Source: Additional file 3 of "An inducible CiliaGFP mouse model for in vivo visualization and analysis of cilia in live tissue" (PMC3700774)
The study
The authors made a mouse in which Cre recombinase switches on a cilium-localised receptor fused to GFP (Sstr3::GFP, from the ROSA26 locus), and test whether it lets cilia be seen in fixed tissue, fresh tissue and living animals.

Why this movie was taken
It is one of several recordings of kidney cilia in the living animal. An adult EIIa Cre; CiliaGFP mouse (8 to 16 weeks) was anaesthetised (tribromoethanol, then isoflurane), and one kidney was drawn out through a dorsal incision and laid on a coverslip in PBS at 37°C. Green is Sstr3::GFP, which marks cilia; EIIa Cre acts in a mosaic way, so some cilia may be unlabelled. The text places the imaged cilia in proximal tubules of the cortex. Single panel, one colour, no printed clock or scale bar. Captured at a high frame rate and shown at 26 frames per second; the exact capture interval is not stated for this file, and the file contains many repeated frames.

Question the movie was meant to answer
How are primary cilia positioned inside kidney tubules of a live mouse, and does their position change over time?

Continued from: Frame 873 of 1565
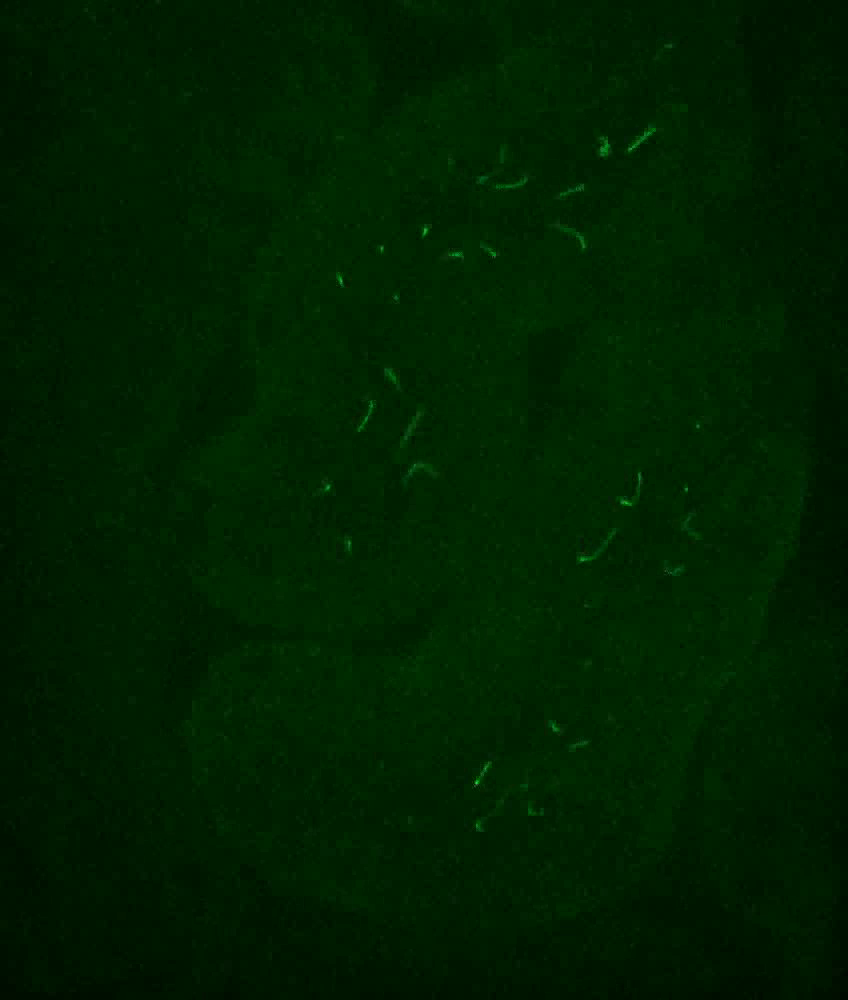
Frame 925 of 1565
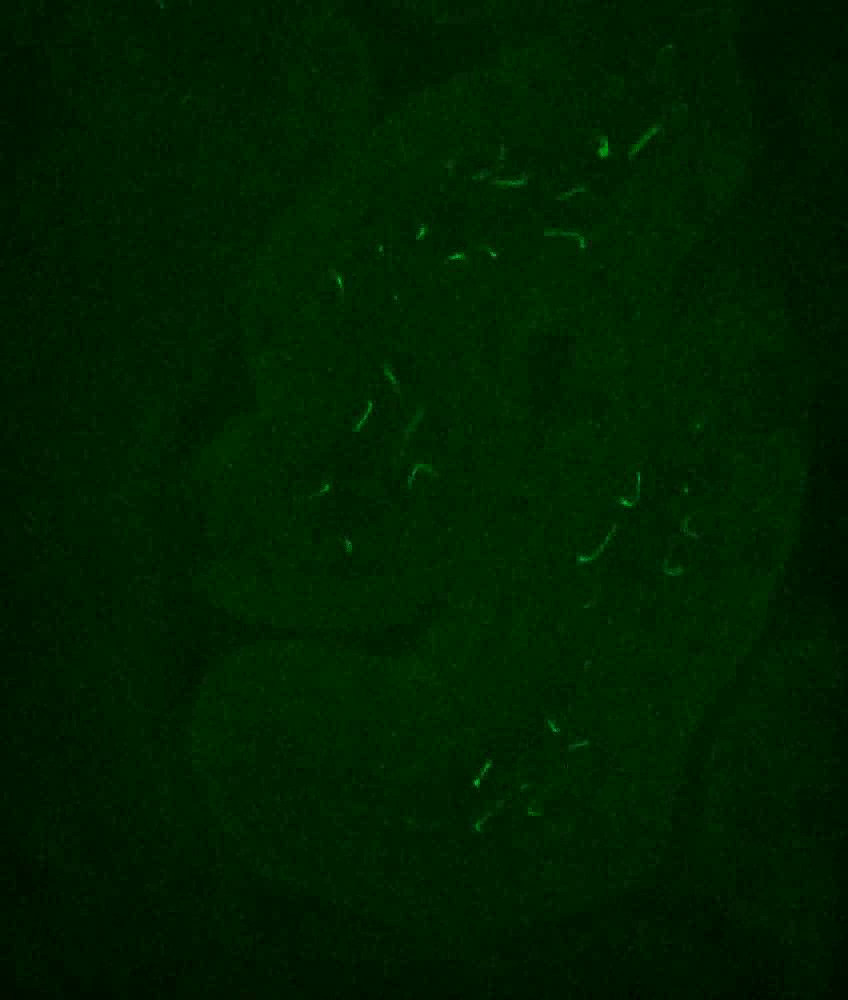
The tubule's cilia calm down again after the stronger rocking. Until about frame 900 the upper limb's bent cilium still lifts its arm into a steep slope with each cycle; the average slope then falls, and the interval ends with a flat arm and a sharp corner. The straight cilium across the lumen, the faint middle-limb shaft and the neighbouring hook follow it, curving, clearing and arching with each lift and less strongly later.

The bent cilium's downturned end stays put throughout, so the arm is pivoting or bending near an anchored end. The same cilia that rose highest now lie flattest, which fits elastic shafts pressed down again as the load between pulses recovers. The large hooked pair again hardly changes, so the drive does not visibly bend every cilium. No cilium settles in a new direction.

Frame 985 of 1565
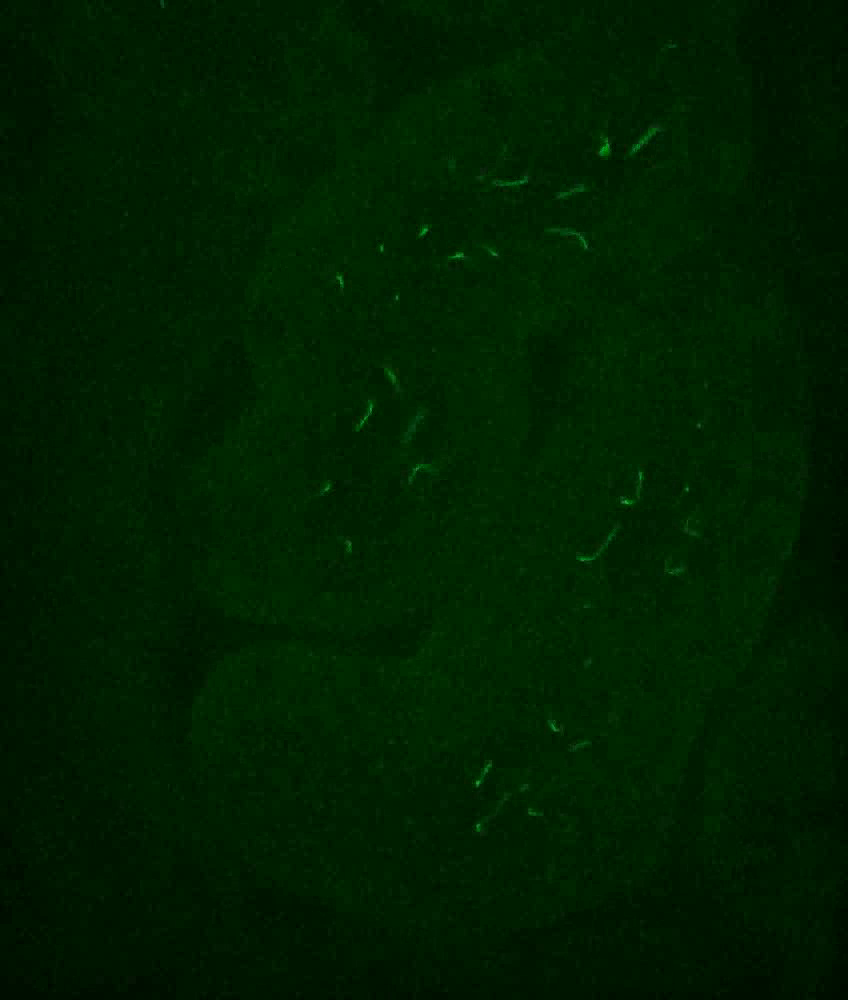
The cilia now rock around their flattest postures so far. The upper limb's bent cilium lies flat at one end of each cycle, at times drooping slightly, and lifts only to a shallow arc at the other; the interval ends near a lift, with its corner softened. In the middle limb, the faint shaft alternates between clear and dim over the same cycles and the hook between a longer and a shorter descending arm.

Flatter average postures across the same cilia suggest a stronger steady load, perhaps faster filtrate flow pressing the shafts toward the wall, though this is a guess without a flow marker. The tissue has also moved back by a small amount since the stronger rocking, so kidney position and ciliary slope may be linked. The large hooked pair keeps its shape, and the cilia's sites do not change.

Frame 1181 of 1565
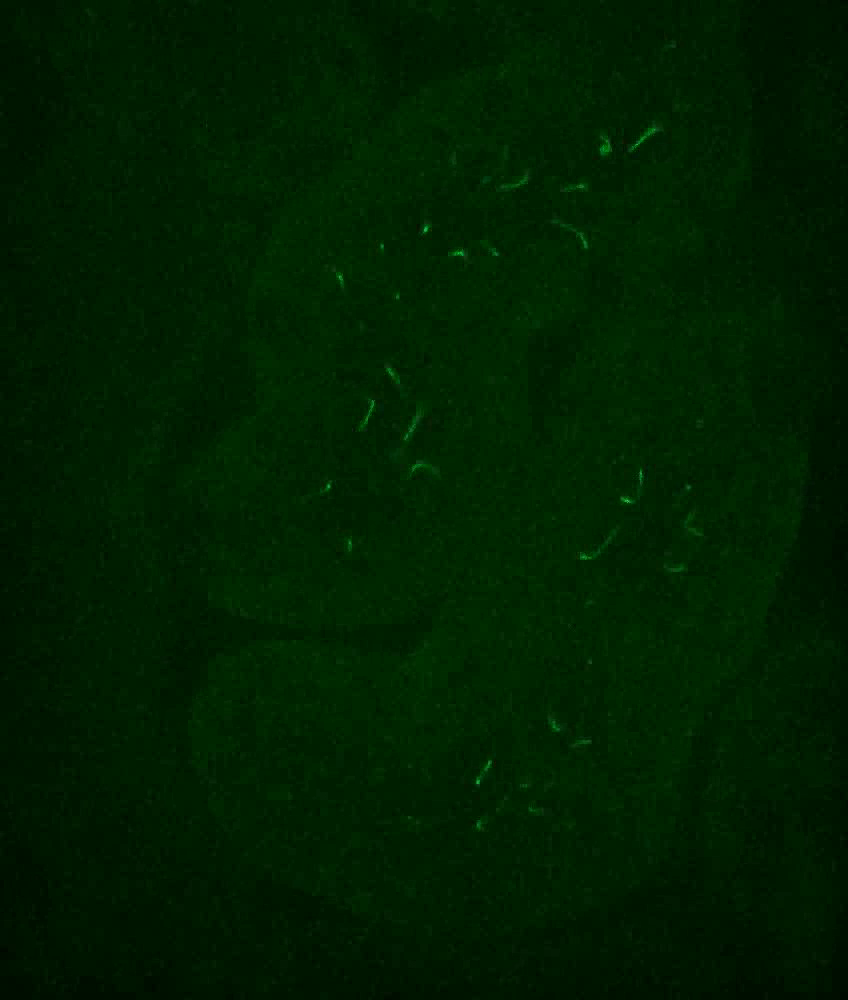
The cilia rock through more than thirty cycles, and the size of the swing waxes and wanes while its timing stays regular. The upper limb's bent cilium lifts furthest around frames 1015 to 1050 and again near the end, which catches it at a high, sloping arc; between lifts its arm keeps returning to flat. At the high points the nearby straight cilium curves up at one end, the faint middle-limb shaft is clear, and the neighbouring hook loses its descending arm and becomes a broad arch.

A steady rhythm with a varying swing is easier to explain by an outside driver of changing strength than by motors within each shaft. Pulsing filtrate is the likely driver, since the bent cilium's downturned end stays put while its other arm changes slope. The far limb's large hooked pair keeps its bends and moves mostly with the tissue. No cilium makes an active-looking stroke or reorients.

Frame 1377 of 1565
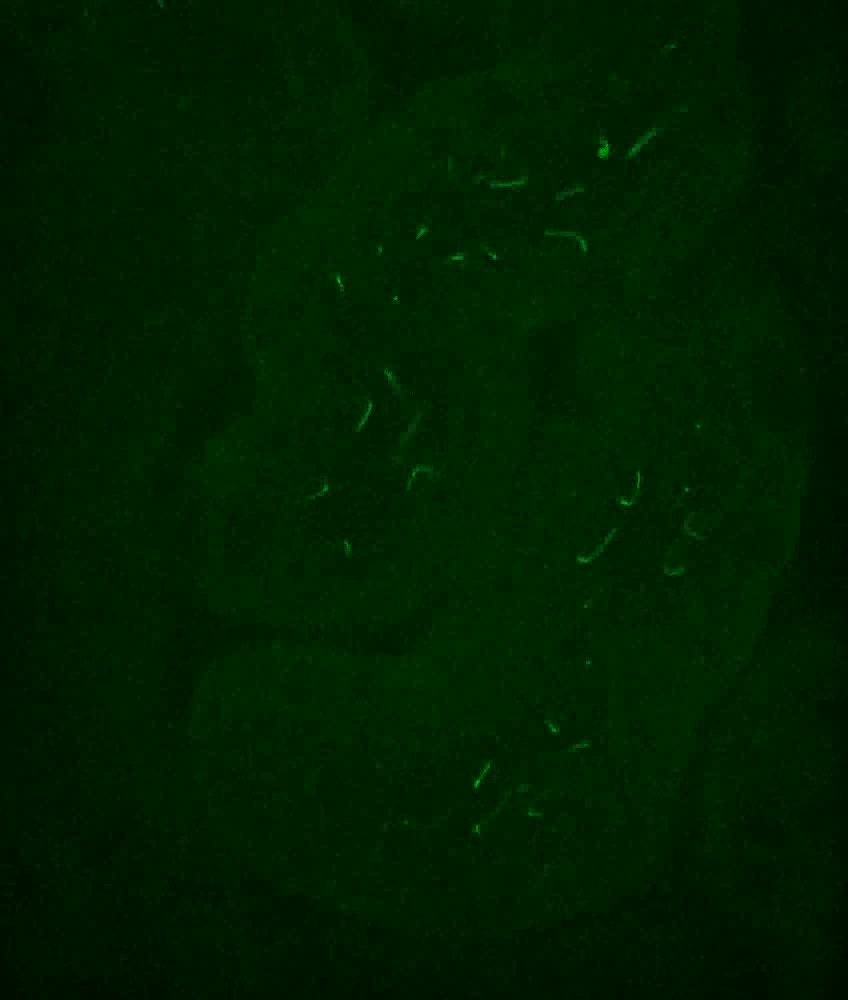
The cilia continue to rock together about fixed sites for some thirty cycles, with somewhat higher lifts around frames 1230 to 1275 and a return to flatter postures afterwards. The upper limb's bent cilium ends flat with a corner. During the higher lifts the faint middle-limb shaft is at its clearest in this interval and the neighbouring hook at its flattest, and both changes fade as the lifts shrink. The link between the limbs therefore holds for the average posture as well as for each cycle.

In the far limb, the large hooked pair keeps its direction, and the L-shaped cilium near the outer wall still shows its short arm better than its long one, so its earlier fading has lasted. That small cilium may have tilted out of the optical section. Nothing suggests active beating or lasting reorientation.

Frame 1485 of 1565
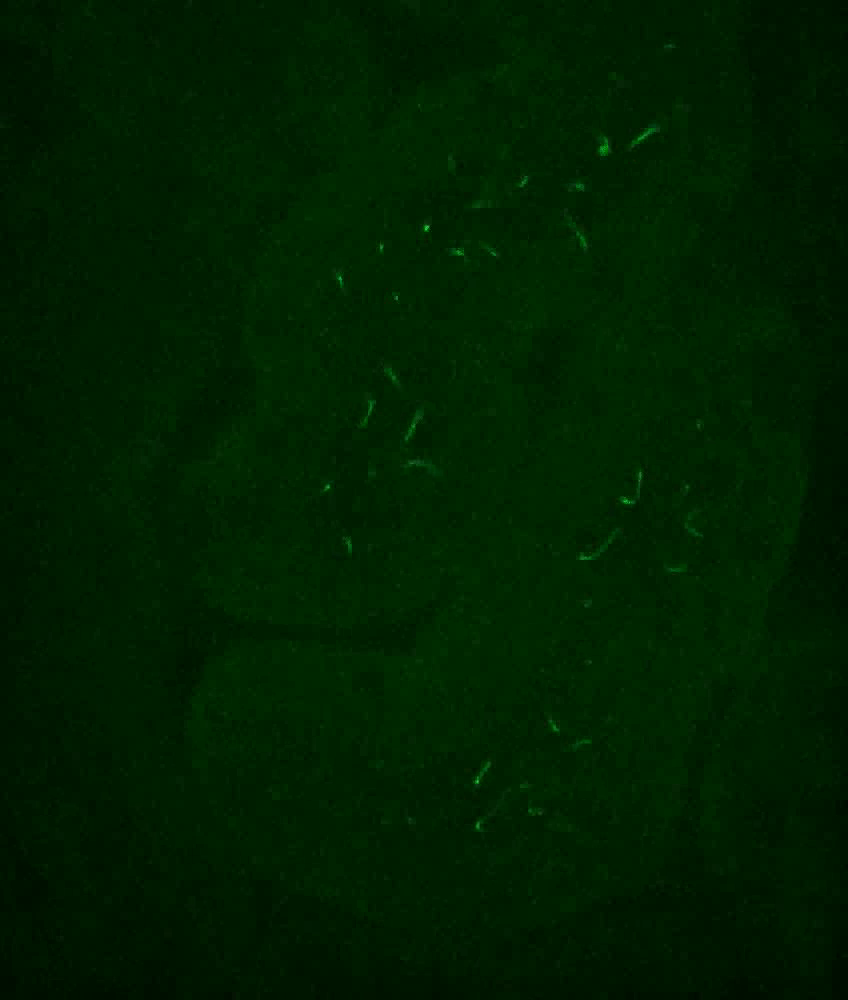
The cilia's rocking grows cycle by cycle into the largest swings so far. After a flat start, the upper limb's bent cilium lifts further with successive cycles from about frame 1420, and by the end its shaft is nearly straight and oblique at the top of the swing. It still falls back to a flat arm with a corner between lifts, so each cycle now spans a wide angle about the same anchored end.

At the top of the swing, the straight cilium across the lumen tilts toward it and shortens to a small trace, the faint middle-limb shaft is clear, and the hook flattens into an arch. In the upper limb the free-looking ends converge, as if shafts on facing walls rise into the lumen together. Filtrate flow that slackens more and more between pulses would produce this, but that is a guess. The whole tubule also begins a slow shift at about frame 1450, small beside the ciliary swing, so tissue motion alone cannot explain it. The large hooked pair changes little as yet.

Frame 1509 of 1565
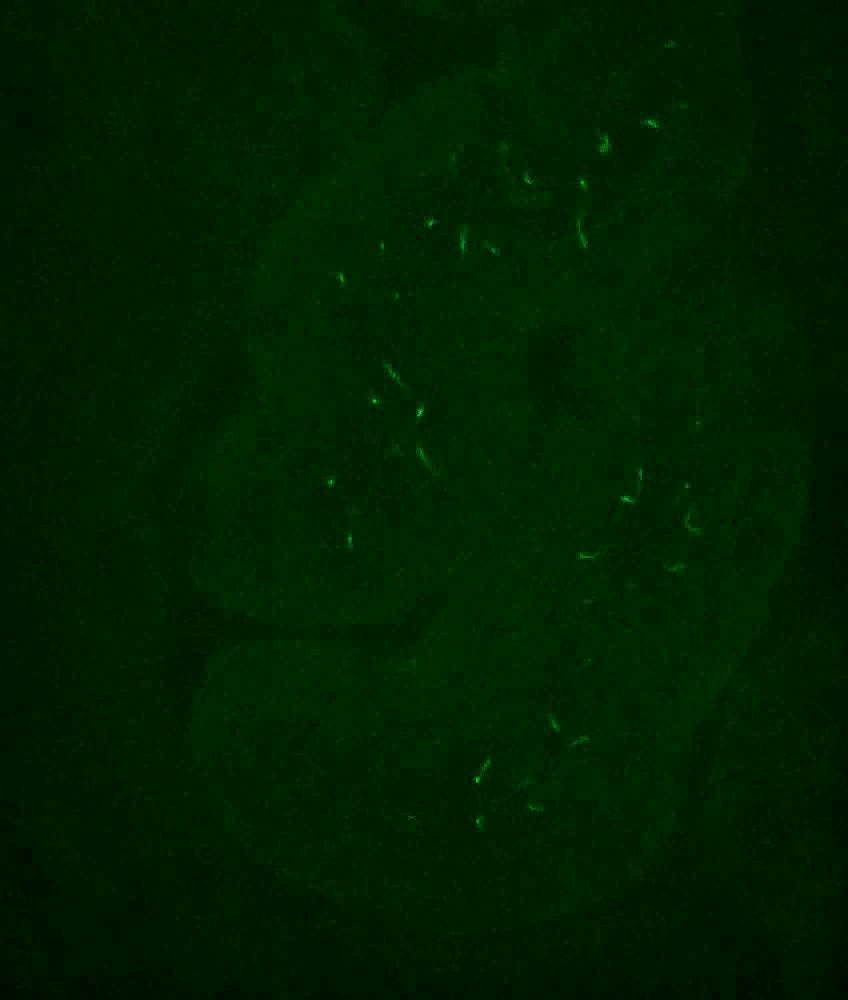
The cilia swing much further with each cycle, and by the end they stop returning to their flat postures. The upper limb's bent cilium alternates between flat and oblique, then between oblique and nearly upright, and ends almost at right angles to its earlier flat arm. The middle limb's hook straightens into an oblique shaft at the top of each swing, a small crosswise cilium in the upper limb turns upright, and two middle-limb shafts shorten to spots or stubs, probably as they tip toward an end-on view.

The far and lower limbs now join in. The long arms of one large hooked cilium and of the lower limb's shaft fade and are gone by the end, while their short ends remain, so the change is not local to the upper lumen. A drop in luminal flow that lets bent shafts rise together is plausible, though flow is not seen. The tubule meanwhile shifts slowly in one direction and does not follow the cilia's back-and-forth course, so the swing is real movement of the shafts. Its growth out of the earlier rhythm fits passive elastic cilia under a failing or changing load better than active beating.

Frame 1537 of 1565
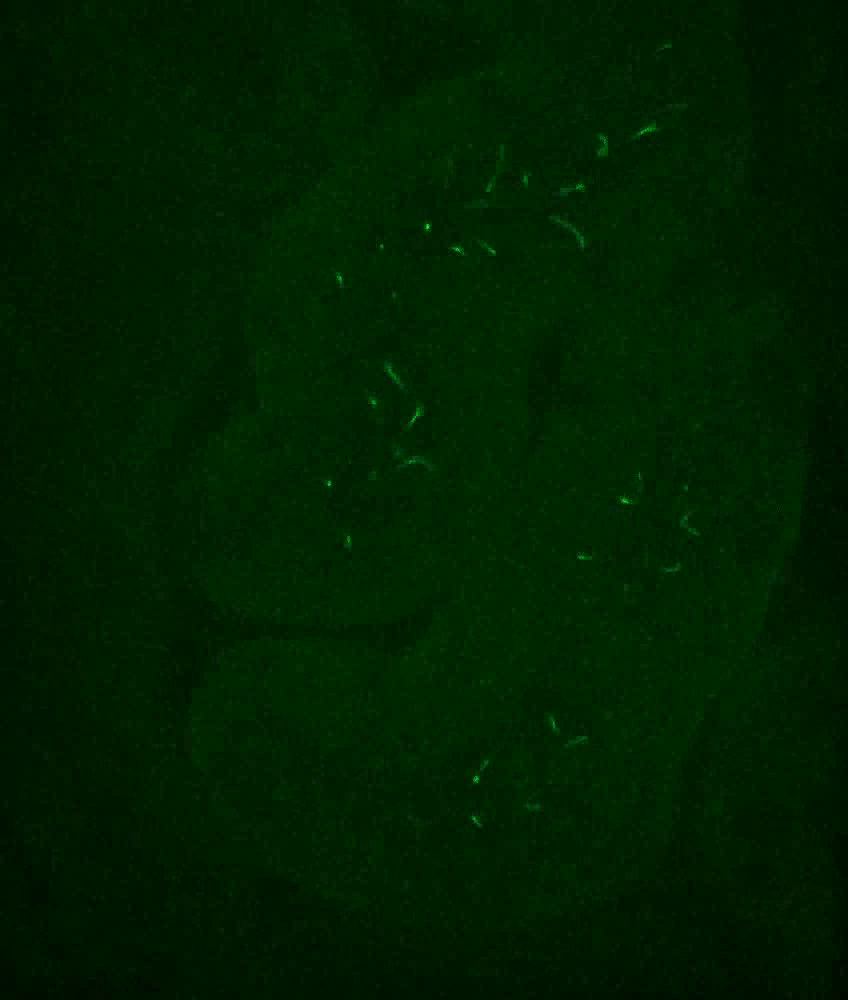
The cilia stay risen for several cycles, lean past upright, and then recoil, each pivoting about a fixed site. The upper limb's bent cilium goes slightly beyond upright from about frame 1516 to 1528, then drops back quickly into a sloping arc at the end, its lower end staying put. The small cilium nearby leans over in the same sense, returns through upright, and ends crosswise.

In the middle limb, one shaft shrinks to a bright spot, probably end-on, then lengthens as the neighbouring hook returns from oblique to an arch. Another cilium, whose short tail used to point sideways, stands up as a clear shaft only during the peak, so it too passes through an end-on view and back.

The tubule keeps its slow one-way displacement while the cilia swing out and return, so a shift of the tissue through focus cannot account for both directions. Luminal flow that slackens, perhaps briefly reverses, then recovers would explain the lean past upright, but flow is not visible here. The large hooked cilium in the far limb has not yet regained its long arm. Unlike the ordinary rocking, this swing does reverse the lean of some cilia, though only transiently.

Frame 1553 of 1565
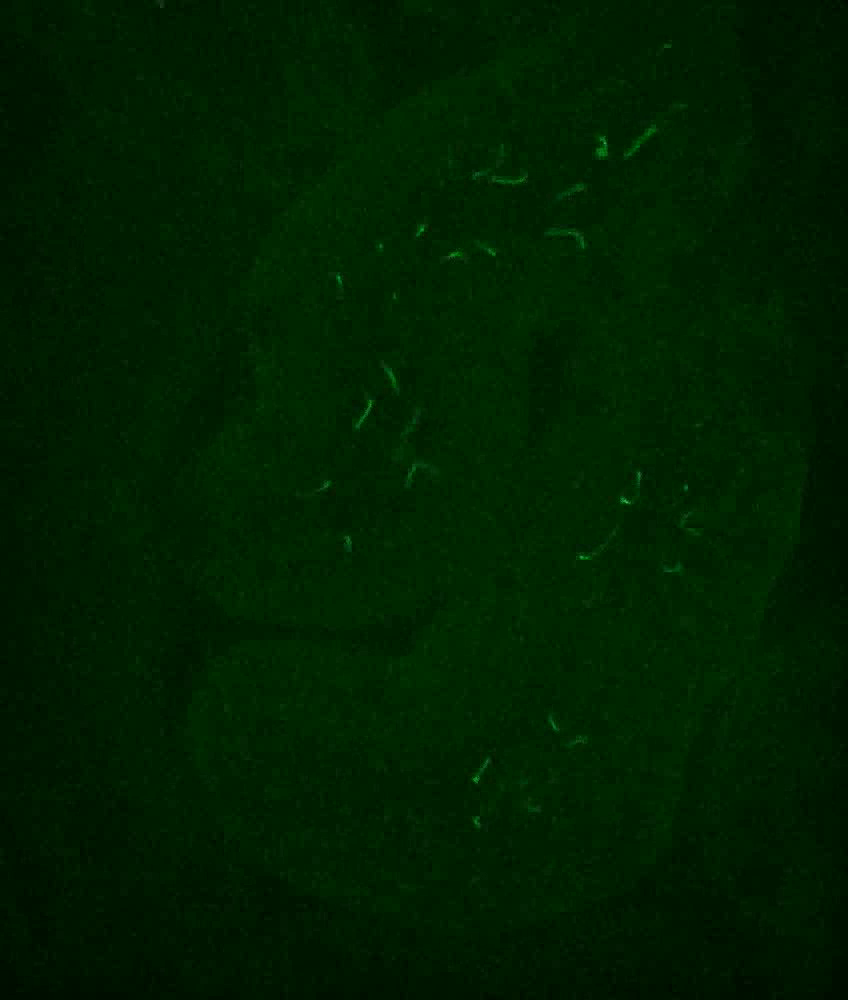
The cilia settle back into the bent postures they held before the large swing, as elastic, passive shafts would if their usual load, probably luminal flow, returned. In the upper limb, the bent cilium's arm drops quickly from sloping to flat and regains its corner, then stays there. The straight cilium nearby goes from a short upright trace to a full crosswise shaft with one upturned end.

Recovery is staggered: the middle-limb shaft that had shrunk to a spot lengthens first, the crosswise shaft follows, and the long arm of the large hooked cilium in the far limb returns later still. A flow change travelling along the tubule, or cilia differing in stiffness or depth, could produce that order.

Such full return argues against shedding or regrowth. It also suggests that the common bent shapes are at least partly flow-loaded, not just resting curvature as I had considered, though flow itself is unseen and movement through focus may still contribute.

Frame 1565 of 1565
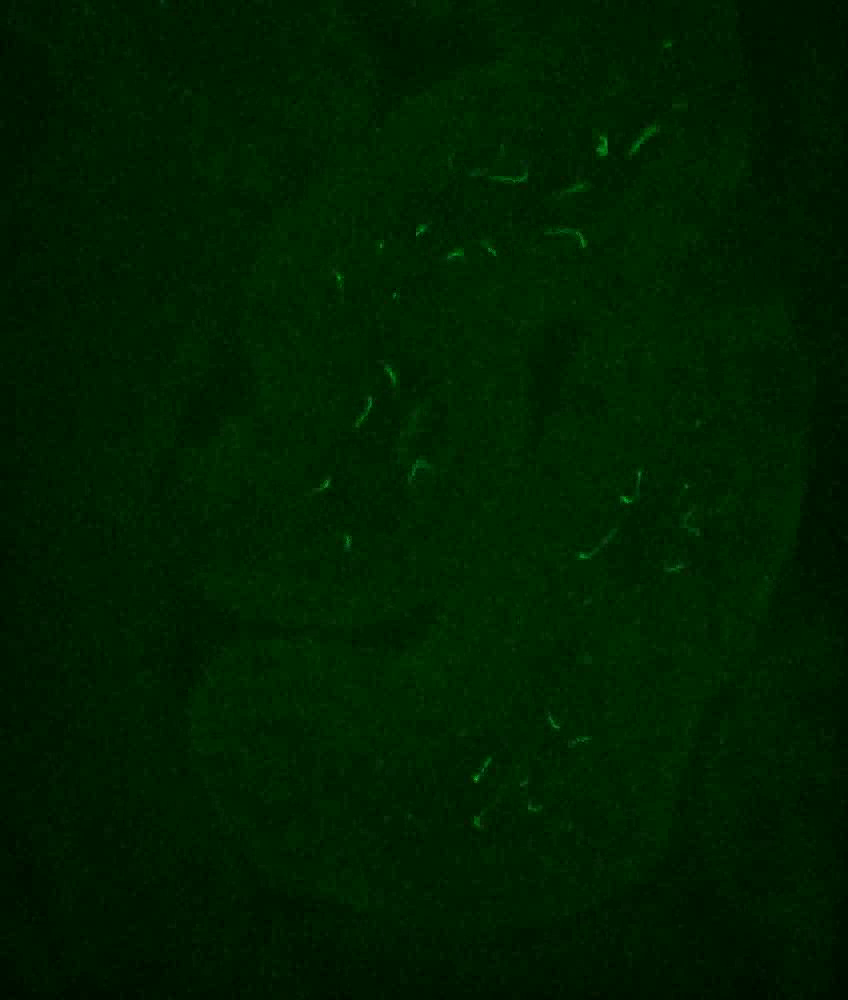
The cilia hold the bent postures they regained after the large swing, so the load on them, probably luminal flow, seems to be back near its usual level. In the upper limb, the bent cilium keeps its flat arm and anchored downturned end, with the corner softening and sharpening slightly, and the large hooked pair beyond the dark gap keeps its long arms. In the lower limb a faint long shaft can again be followed from the short end that had stayed visible. The middle limb's faint shaft is clear, then diffuse, which fits the usual rocking resuming at small size.

The tubule itself has not returned: it stays slightly displaced from where it lay before the swing, while the cilia have recovered. Ciliary posture is therefore not simply a readout of tissue position.

Across the movie, the cilia keep fixed anchoring sites while their shafts give way and spring back, in small regular cycles most of the time and once by a large angle. That fits passive, elastic cilia driven from outside, probably by pulsing filtrate, although flow itself was never seen.

